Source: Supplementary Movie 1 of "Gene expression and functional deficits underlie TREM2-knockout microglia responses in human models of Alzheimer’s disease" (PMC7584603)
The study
The authors differentiate microglia from human iPSC lines that are wild type or CRISPR TREM2 knockout on the same genetic background, and compare their survival, phagocytosis, migration and signalling.

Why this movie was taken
It belongs to the calcium imaging of cells given SDF-1α (CXCL12, 250 ng/mL in the matching figure), a ligand of the chemokine receptor CXCR4, in calcium-free buffer. Cells carry two calcium dyes: Fluo-4 (green, brighter when cytosolic calcium rises) and Fura-Red (red, dimmer when calcium rises with this excitation). One field, single confocal plane, 40× objective, room temperature. The genotype is not labelled; file order suggests wild type, with the knockout in Movie 2, but this is not certain. The time of SDF-1α addition is not marked. The printed clock runs 00:00 to 01:59 min:sec over 120 frames (about 1 s each), although the methods state 20 frames per minute. The scale bar is probably 20 µm, as in the matching figure.

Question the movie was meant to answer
Does cytosolic calcium change in these microglia when SDF-1α is applied, and if so in which cells, when and for how long?

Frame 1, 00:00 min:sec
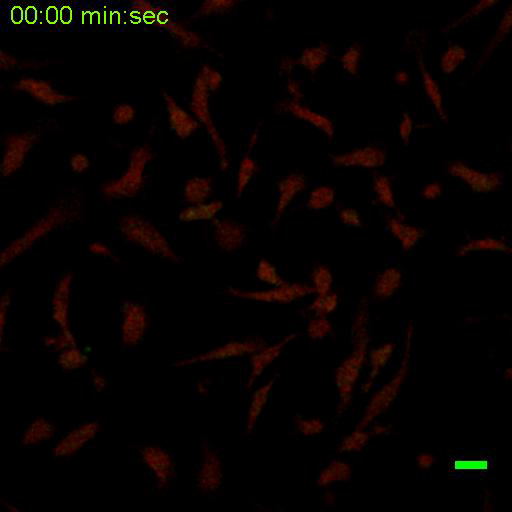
These human iPSC-derived microglia appear to be at rest, with low cytosolic calcium: Fura-Red dominates in nearly every cell and Fluo-4 is barely detectable. A few, including a short elongated cell touching a rounder neighbour and some small compact cells, show slightly more Fluo-4. They may have higher resting calcium, but uneven dye loading could look the same, and one frame cannot separate the two. The population is mixed in shape, from spindle-like and tapered cells with long processes to compact, rounded ones, as expected of motile microglia in culture.

Microglia use CXCR4 to sense SDF-1α and steer migration. In other leukocytes, the receptor activates Gi, whose freed βγ subunits stimulate phospholipase C-β; the resulting IP3 opens calcium channels in the endoplasmic reticulum. SERCA pumps then return calcium to the store and plasma-membrane pumps expel it. Because the buffer lacks calcium, influx cannot sustain a signal, so any rise here should come mainly from internal stores and probably be brief.

A true rise should brighten Fluo-4 while dimming Fura-Red in the same cell, whereas focus drift would move both together. Since neither the time of SDF-1α addition nor the genotype is marked, I take this frame as a provisional baseline.

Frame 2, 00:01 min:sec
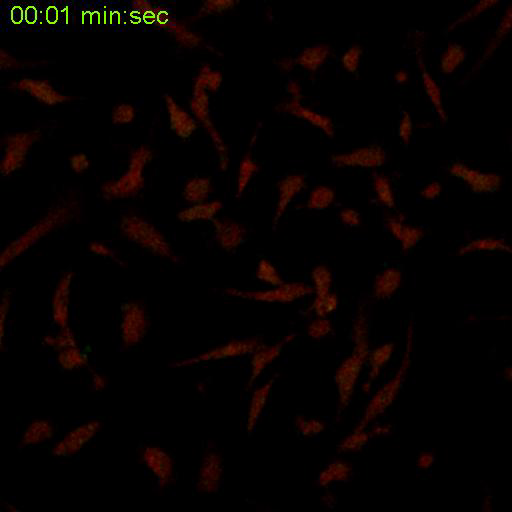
The microglia remain near rest over this interval. Fura-Red still dominates across the field and no cell starts a new calcium release from the endoplasmic reticulum. Leak from the store and pumping by SERCA and the plasma membrane are probably in balance in most cells. This could mean that SDF-1α has not reached the cells, or that CXCR4 signalling has not yet produced enough IP3 to open the store's channels; one second cannot tell these apart.

The short elongated cell touching its rounder neighbour is an exception: it loses more than a quarter of its Fluo-4 in this second, while the neighbour hardly changes. It may be clearing calcium from a release that began before recording, which would mean these cells fire occasionally without a marked stimulus. The fainter Fluo-4 excess in one small compact cell also drops, but that cell is so dim that the change may be frame-to-frame noise. Uneven dye loading alone would not explain the fading in either cell.

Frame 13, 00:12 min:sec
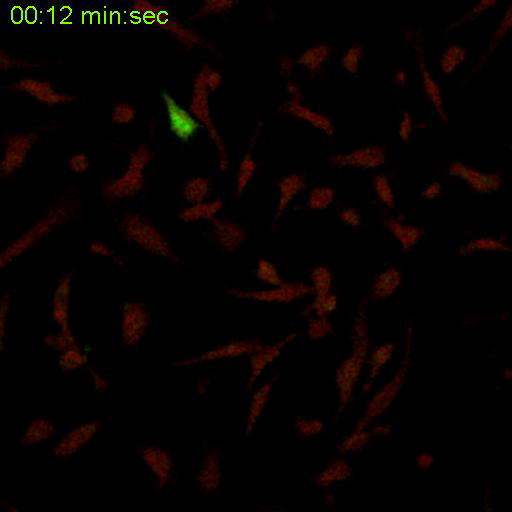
One microglial cell has released calcium into its cytosol, the first clear event in the movie. This wedge-shaped cell in the upper part of the field drifts slowly upward in Fluo-4 from about 00:08, roughly doubling by 00:11, and then brightens more than threefold in one second at 00:12, while its Fura-Red dims by about a tenth. That opposite change is what a true calcium rise predicts, and focus drift would not produce it. With no calcium in the buffer, the source is most likely the endoplasmic reticulum. The slow climb followed by an abrupt rise fits IP3 channels reaching threshold and calcium then opening more of them.

Calcium is raised from the cell body into the tapered tip, yet the spindle-shaped cell alongside remains at rest, so there is no sign of spread between cells. A slender cell in the lower left shows a small Fluo-4 rise that peaks at 00:10 and is already fading, perhaps a release that never reached threshold. The rest of the field stays at rest. The wedge-shaped cell could be an early responder to SDF-1α or could be firing spontaneously, as microglia sometimes do; a single cell cannot decide.

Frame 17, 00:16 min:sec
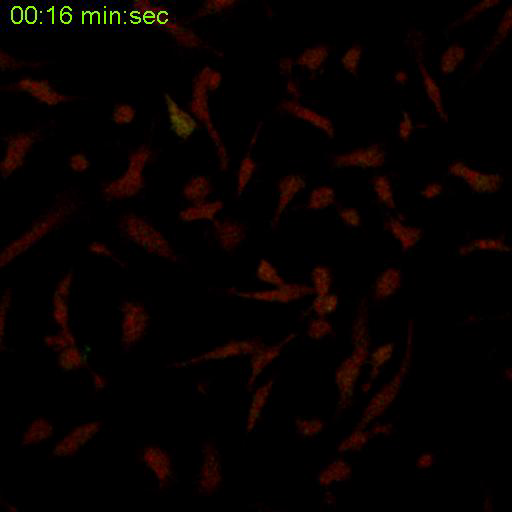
The responding microglial cell is now clearing calcium from its cytosol: release has fallen behind removal. Its Fluo-4 excess shrinks by about 30% each second from 00:12, and by 00:16 roughly a fifth of the peak excess is left, while the dimmed Fura-Red begins to return. The recovery of Fura-Red argues against bleaching or dye leaking from a damaged cell, which would not restore that signal.

Probably the IP3 channels have closed, through calcium-dependent inactivation, falling IP3 or a partly emptied store, while SERCA refills the endoplasmic reticulum and plasma-membrane pumps expel the rest. Without external calcium, store-operated entry cannot prolong the signal, which fits so quick a fall. The broad cell body stays brighter than the tapered tip, but both lose calcium in near parallel, so the difference probably reflects cell thickness rather than stronger pumping in the thin end.

No other cell has joined in, so a field-wide SDF-1α response is still not evident, and spontaneous firing remains plausible.

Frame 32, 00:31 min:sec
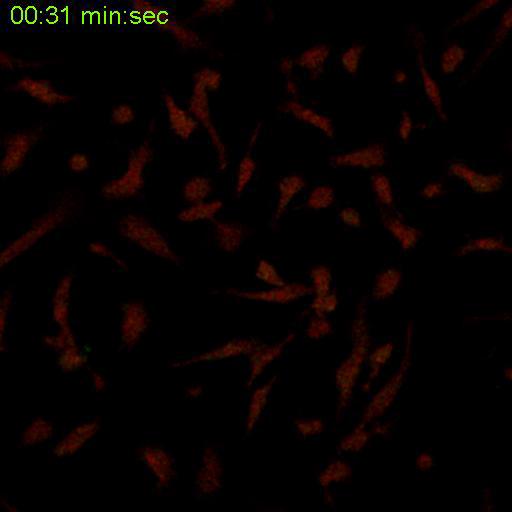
The responding microglial cell has finished its calcium transient and returned to rest. About a tenth of the peak Fluo-4 excess still lingers in its wedge-shaped body at 00:18, it is barely detectable by 00:21, and from about 00:24 the cell matches its Fura-Red-dominated neighbours, so full recovery took roughly 10 to 12 s. The loss keeps nearly the same fraction each second, with a time constant of 2.5 to 3 s. That is expected if release has stopped and SERCA and plasma-membrane pumps remove calcium in proportion to how much is left.

The cell keeps its shape and regains Fura-Red, so it was probably signalling rather than dying. It shows no second spike by 00:31, so this is not rapid oscillation, perhaps because IP3 has fallen or the store has not fully refilled.

Every other cell stays near baseline, with small Fluo-4 differences no larger than frame-to-frame flicker. This lone, self-limited event looks more like spontaneous firing than a population response, so SDF-1α has probably not yet taken effect.

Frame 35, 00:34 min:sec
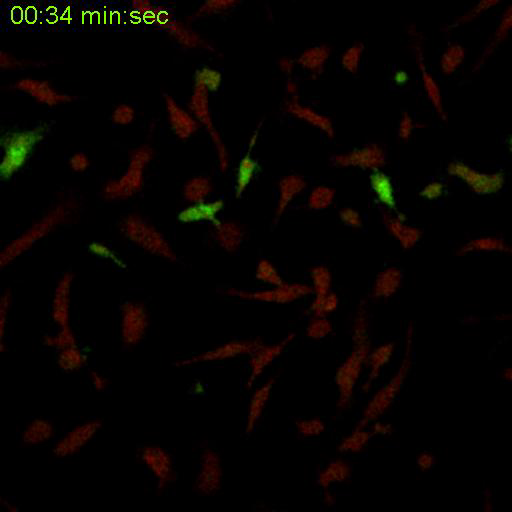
Several microglia are now releasing calcium almost together, the first multi-cell response, which makes arrival of SDF-1α shortly before this the likeliest cause. The field is still quiet at 00:32. At 00:33 Fluo-4 rises in a small tapered cell, in the elongated cell touching a rounder neighbour and weakly in a few others. By 00:34 about ten scattered cells have responded, the strongest with more than tenfold brighter Fluo-4 and Fura-Red dimmed by one or two tenths.

Such synchrony fits a shared stimulus driving CXCR4, Gβγ and phospholipase C-β to make IP3 and open endoplasmic reticulum stores. A mechanical effect of adding solution could also synchronise cells; iPSC microglia do signal in response to shear, but preliminary evidence suggests that response needs external calcium [PMC12424127], which is missing here. Resting cells lie between responders, and the rounder neighbour stays quiet despite contact, so a wave passing between cells is unlikely.

Most responders lie in the upper half of the field. Uneven ligand arrival or differing CXCR4 levels could explain this. The wedge-shaped cell that fired at 00:12 remains at rest, perhaps with its store or channels still recovering, or simply less sensitive to the ligand.

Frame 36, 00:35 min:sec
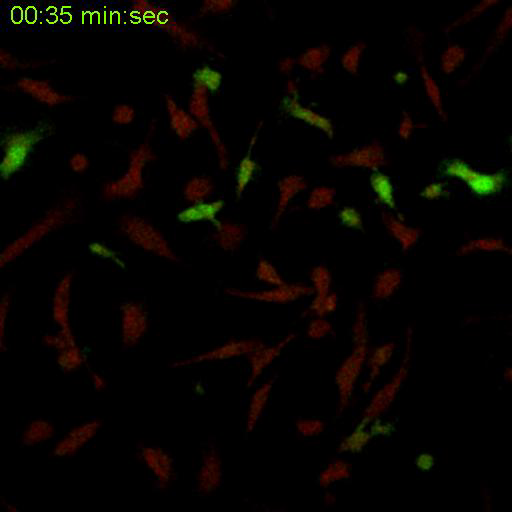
More microglia are joining the calcium response while some early responders already clear calcium, so each cell is running its own short release with its own delay. The curved cell at the right was intermediate at 00:34 and is now the brightest in Fluo-4, up more than tenfold from rest. Its Fura-Red is almost unchanged, perhaps because Fluo-4 light spills into that channel; focus drift would still have moved both dyes together. This again suggests a partial rise that passes the IP3-channel threshold and then reinforces itself. Its broad end is brightest, though greater cell thickness there could contribute.

An elongated cell in the upper centre, silent a second ago, now responds along its length, and a small compact cell strengthens. A rounded cell and an adjacent pair in the lower right also switch on, weakening my suggestion of an upper-half bias. New responders in both halves fit differing CXCR4 or IP3 sensitivity better than one sweeping ligand front.

Meanwhile Fluo-4 falls in a tiny round cell and a tapered one, probably as SERCA and membrane pumps overtake release. Most cells, including the 00:12 responder, remain at rest.

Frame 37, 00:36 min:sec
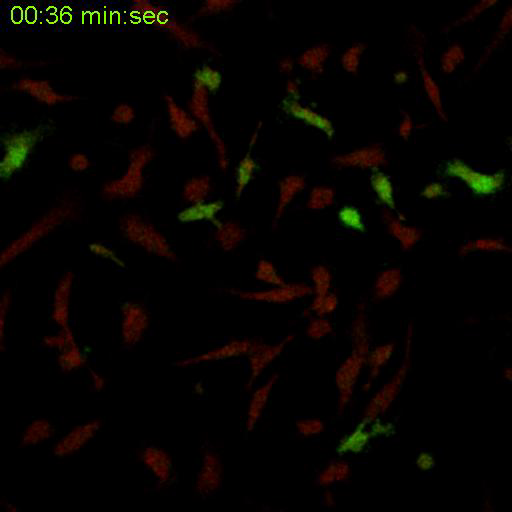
The microglial response is turning from recruitment to recovery: no clearly new cell joins, two late responders reach strong release, and most earlier ones now clear calcium. The compact teardrop-shaped cell, intermediate at 00:35, more than doubles its Fluo-4, and the larger cell of the lower-right pair does the same. Both repeat the partial rise and then surge, as if IP3 built up slowly until calcium began opening more of the IP3 channels. The teardrop's Fura-Red does not dim, so its release is read from Fluo-4 alone. The elongated upper-centre cell also gains slightly.

Elsewhere removal is winning. The large curved cell and the elongated cell touching its rounder neighbour each lose about a quarter of their Fluo-4 excess in this second, and so does the lower-right round cell, a second after switching on. The thin tapered cell and the tiny round one lose about half. These two small cells may clear faster because they have more pumping membrane per volume, although an earlier end to release could also explain it.

Most microglia still show no response, so sensitivity or coupling to calcium release probably differs between cells.

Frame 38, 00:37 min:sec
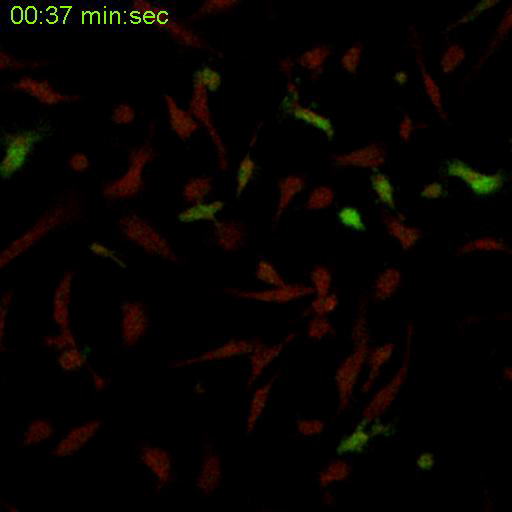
The responding microglia are now mostly clearing calcium, but recruitment has not ended. A thin spindle cell at the upper right edge, at rest a second ago, gains Fluo-4 along its visible length while its Fura-Red dims by about a fifth. It lags the first responders by about 4 s, so my earlier view that recruitment was giving way to recovery was premature. Late ligand arrival or slower IP3 build-up could both explain the delay.

Removal leads in most others. A third or more of the remaining Fluo-4 excess goes in this second from the small cell at the end of a resting spindle cell, the tapered cell beside the teardrop-shaped one and the cell touching its rounder neighbour, although their Fura-Red has not yet recovered. The larger cell of the lower-right pair fades only a second after its surge, and the curved cell loses about another quarter. The teardrop-shaped cell, which surged with the lower-right cell, loses only about a seventh. Release there probably still nearly matches SERCA and membrane pumping, so a shared onset does not set a shared duration. Most microglia remain at rest.

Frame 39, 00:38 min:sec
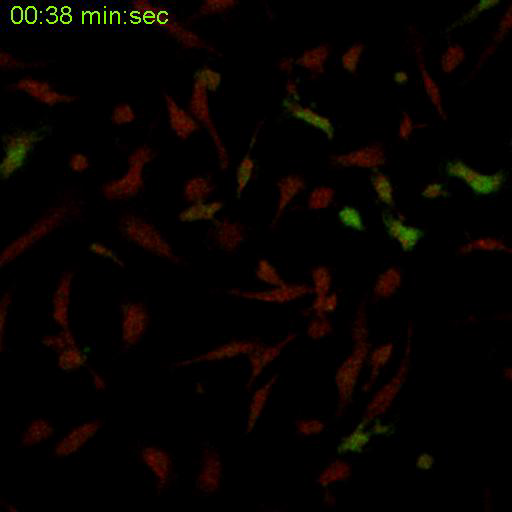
A further microglial cell has joined about 5 s after the first responders, so recruitment is still trailing on cell by cell. This broad, angular cell, just below the tapered one beside the teardrop-shaped cell, was Fura-Red dominated at 00:37. Its Fluo-4 now rises about sixfold in one second, with slightly dimmer Fura-Red, and its wide lower body is about twice as bright as its upper part. Release may have started in the body and not yet equalised, though cell thickness could contribute.

Its tapered neighbour fired earlier and is now clearing, so a local signal such as released ATP is possible. However, the triangular cell at that neighbour's other end stays at rest, and slow IP3 build-up explains the delay equally well.

Elsewhere SERCA and membrane pumps are probably winning: calcium falls further in the cell touching its rounder neighbour, the lower-right round cell and the left-edge cell. The teardrop-shaped cell and the curved cell each lose about a quarter of their Fluo-4 excess, so removal now leads in both. The late spindle cell still gains Fluo-4, so release there probably exceeds removal.

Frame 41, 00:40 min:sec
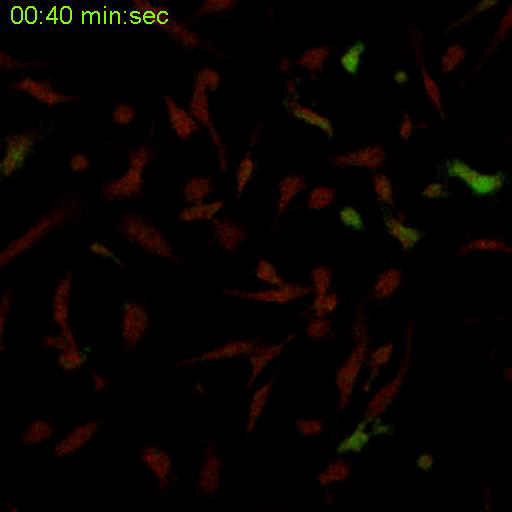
Recruitment is still not over: another microglial cell releases calcium about 6 to 7 s after the first responders, while most others clear theirs. This compact, wedge-like cell near the top right is close to baseline at 00:38, intermediate at 00:39 and bright in Fluo-4 with its Fura-Red dimmed by about a tenth at 00:40. It repeats the partial rise and then surge, and no adjacent cell fires with it, so slow IP3 build-up within the cell explains it better than spread from a neighbour.

The curved cell is releasing calcium again. Its Fluo-4 excess had fallen to about 40% of the peak by 00:38 to 00:39, and at 00:40 it rises by about a third in one second, in the arm and the broad end together. The lower-right pair also brightens again. Without external calcium, their stores must still hold releasable calcium, and some IP3 channels have probably recovered from inactivation.

Removal still leads in the broad angular cell, the late spindle cell and the teardrop-shaped one, and the small cell capping a resting spindle cell is back near baseline. Repeat release, as well as onset, therefore differs between cells.

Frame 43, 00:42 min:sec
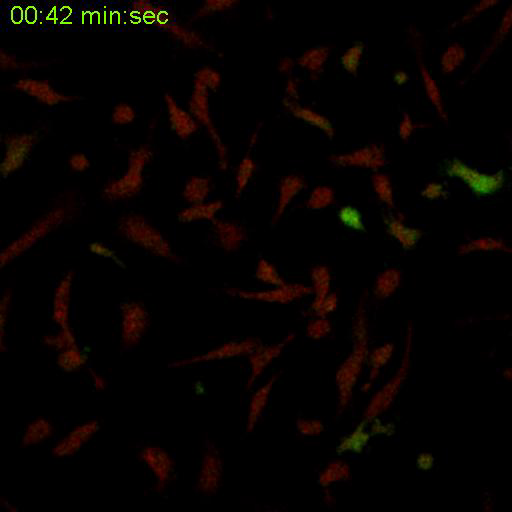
One microglial cell is releasing calcium strongly again while most other responders continue to recover. The teardrop-shaped cell had lost more than half of its Fluo-4 excess by 00:40, but its Fluo-4 climbs at 00:41 and is strong at 00:42. Its dip was therefore not final recovery. This second surge comes about 6 s after the one at 00:36, so its store still held releasable calcium, even without external supply. Probably IP3 stayed high while its channels recovered from inactivation and SERCA recaptured some calcium, which could begin an oscillation, though one repeat cannot establish a rhythm.

A tiny cell or fragment in the lower centre also flashes a second time, about 8 s after it joined the first wave at 00:34, so repeated release is not confined to one cell. The curved cell's second, smaller release peaks at 00:40 to 00:41 and is now declining.

Removal wins elsewhere: the compact wedge-like cell near the top right falls steeply within 2 s of its bright frame, and the late spindle cell is near baseline about 5 s after switching on. The broad angular cell has stopped falling and holds at a raised level, so release there probably continues at a low rate.

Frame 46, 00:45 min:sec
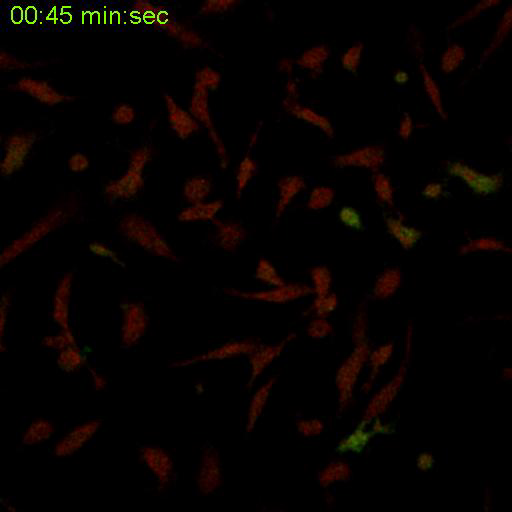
The microglia are now mainly in recovery, as removal overtakes release even in the two strongest responders. The curved cell, after its second release at 00:40 to 00:41, steadily loses Fluo-4, its thinner arm and broad end falling together. With no external calcium, its store has probably run low or its IP3 channels have closed, letting SERCA and membrane pumps prevail. The teardrop-shaped cell stays bright through 00:43, then loses about half of its Fluo-4 excess by 00:45. Its second surge was thus another self-limited release, but two peaks still do not establish a rhythm.

The compact wedge-like cell near the top right returns almost to baseline about 5 s after its peak, and the elongated upper-centre cell is nearly there too. The larger cell of the lower-right pair is an exception: its Fluo-4 persists and even creeps up, with Fura-Red still dimmed, suggesting continued or renewed release, or weak removal. A curved cell in the left half, silent during the burst, has crept up to about twice its resting Fluo-4, beyond its own flicker, so it may be approaching release. Recruitment may therefore not have ended.

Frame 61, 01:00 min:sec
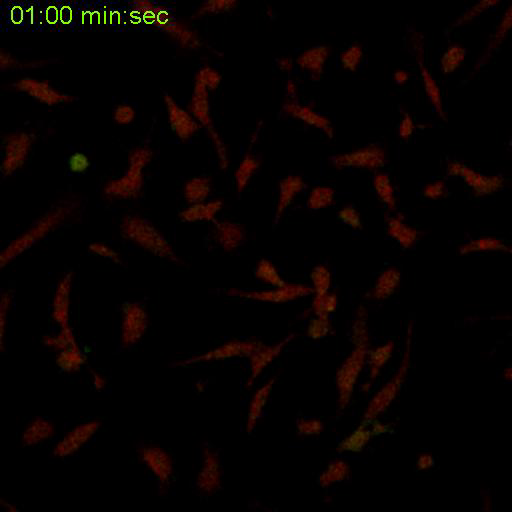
The microglia have moved from one near-synchronous burst to scattered, unsynchronised releases. The curved cell in the left half continues its slow climb into a surge by 00:48 and is near baseline by 00:52. The tiny cell or fragment in the lower centre flashes a third time at 00:50, again about 8 s after its last. A dim rounded cell, linked by a thin process to the elongated cell that touches a rounder neighbour, responds weakly at 00:55 for about 3 s, and a small round cell on the left climbs slowly before becoming strongly Fluo-4 bright at 01:00.

The teardrop-shaped cell surges a third time at 00:52 to 00:54, about 11 s after its second, now supporting repeated, irregular oscillation. Its tapered neighbour also refires at 00:52, so local signalling is possible, but nearby resting cells argue against a spreading wave. Smaller second rises occur in the left-edge cell near 00:51 and the lower-right round cell near 00:58. Probably IP3 persists while SERCA recycles calcium into the stores, allowing repeats without influx.

The right-hand curved cell is back near baseline, while the larger cell of the lower-right pair declines slowly, suggesting prolonged release or weak removal.

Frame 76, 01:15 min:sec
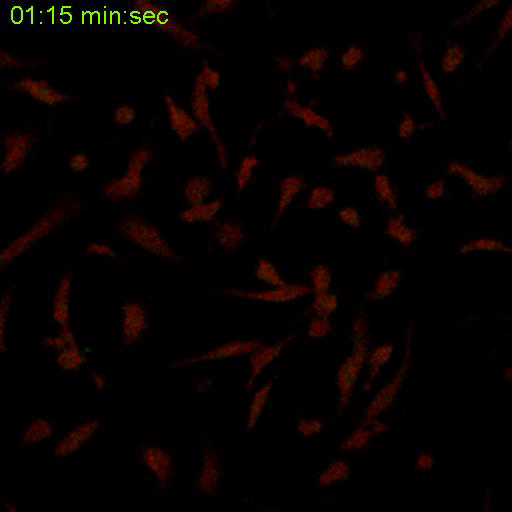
The microglia's response is dwindling to a few isolated releases, and by 01:15 nearly every cell is back near baseline. The elongated cell touching its rounder neighbour refires at 01:06 and peaks at 01:07, about 33 s after its first peak, then recovers by 01:15 while the neighbour again stays at rest. This release reaches only about half of the first one's Fluo-4 rise, as expected if the store is only partly refilled or IP3 is lower. The tiny cell or fragment in the lower centre flashes a fourth time at 01:05, but now after a gap of 15 s rather than 8 s. The lowest cell of a stacked trio rises modestly at 01:02 without its partners.

The small round cell on the left holds a fluctuating high level until about 01:09 and clears by 01:15. It is small yet slow, which weakens my idea that small cells clear faster. The larger cell of the lower-right pair finally recovers, ending a signal of about 30 s.

The teardrop-shaped cell shows no clear fourth surge, keeping only slight excess Fluo-4. Repeats may be running down as membrane pumps expel calcium that cannot be replaced, or as CXCR4 desensitises; these frames cannot separate the two.

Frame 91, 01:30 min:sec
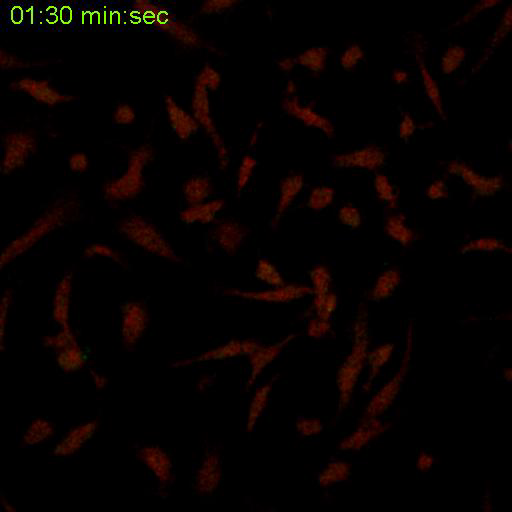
The microglia are back at resting calcium, and the burst that began at 00:33 now looks finished or at least paused. From 01:15 to 01:30 no cell pairs a clear Fluo-4 rise with Fura-Red loss. A few compact cells keep slightly more Fluo-4 than their neighbours, but it stays within flicker, so this may be dye loading or mildly raised calcium rather than release. The activity lasted roughly 40 s across the field, although most single releases were much shorter.

The teardrop-shaped cell, whose surges came about 6 and then 11 s apart, has now been silent for some 35 s, so its oscillation has probably run down rather than merely slowed. IP3 may have fallen as CXCR4 desensitises, or the stores may hold too little calcium after membrane pumps expelled part of it. Silence alone cannot separate these; a second agonist or a store-emptying drug would.

The cells keep their Fura-Red and show no obvious damage. Their outlines still change slightly, and more in cells that fired than in silent ones: the thin tapered responder bends, and the compact responder beside the right-hand curved cell pushes a short process toward it. The calcium signallers thus appear to be the more motile cells, whichever causes which.

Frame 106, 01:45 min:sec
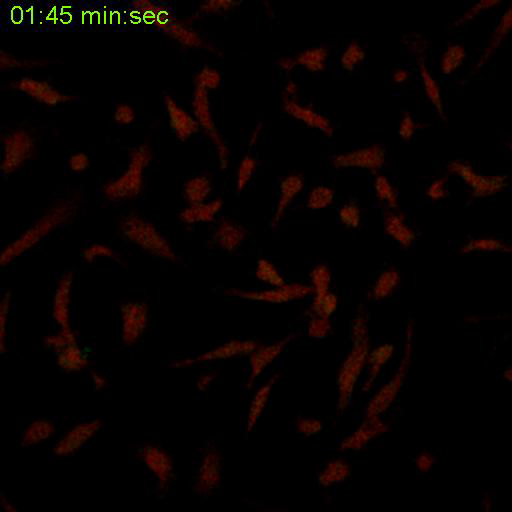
The microglia remain at resting calcium, with no cell pairing a clear Fluo-4 rise with Fura-Red loss between 01:30 and 01:45. The field has now been quiet for about 30 s, so the burst looks finished rather than paused. Only one cell fired clearly in the 33 s before the burst, so this silence fits a return to that sparse background activity. It does not rule out a late repeat, since one cell refired after 33 s.

A few compact cells, including one in the stacked trio, keep a slight Fluo-4 excess throughout. I called this flicker at 01:30, but its persistence in the same cells points to uneven dye loading or slightly higher resting calcium.

Probably removal again balances store leak, with IP3 low or stores too depleted to fire. No cell body migrates, though responders go on reshaping slightly more than silent cells. Fifteen seconds is very short for microglial movement, particularly at room temperature. In iPSC microglia following ADP, store calcium release can be blocked without stopping directed migration [PMC12424127], so a calcium response here would not by itself predict movement.

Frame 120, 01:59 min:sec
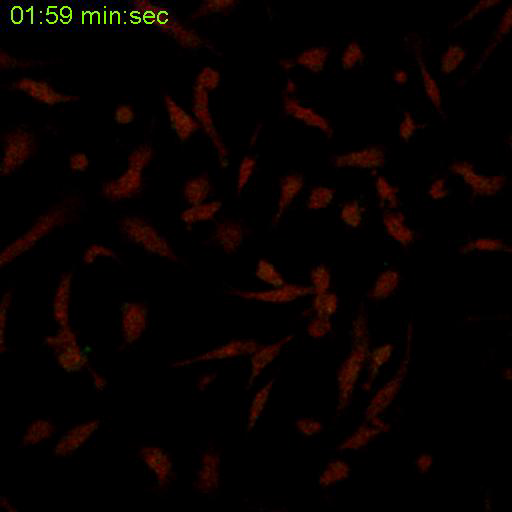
One microglial cell breaks the quiet: at 01:55 a dim, rounded cell beside the elongated one that touches a rounder neighbour releases calcium. Its Fluo-4 jumps several-fold in one second across most of the cell while its Fura-Red dims by about a tenth, then falls by more than half at 01:56 and is back near rest by 01:58. This cell responded only weakly at 00:55, so its store still held, or had recaptured, releasable calcium after two minutes without external calcium. The elongated cell next to it stays at rest, so the release is not passed on. It could be spontaneous, like the one at 00:12, or a late effect of SDF-1α; a single event after about 40 s of silence cannot decide.

Every other cell stays near baseline, and the same compact cells keep a slight, steady Fluo-4 excess. Taken together, calcium rose in a minority of cells from 00:33, each with its own delay and duration, and a few repeated. This fits CXCR4-driven release that ended as IP3 fell or stores ran down, though this last cell shows that not every store was empty. With no marked addition time or buffer-only control here, linking the burst to SDF-1α remains an inference, and one field cannot reveal genotype.

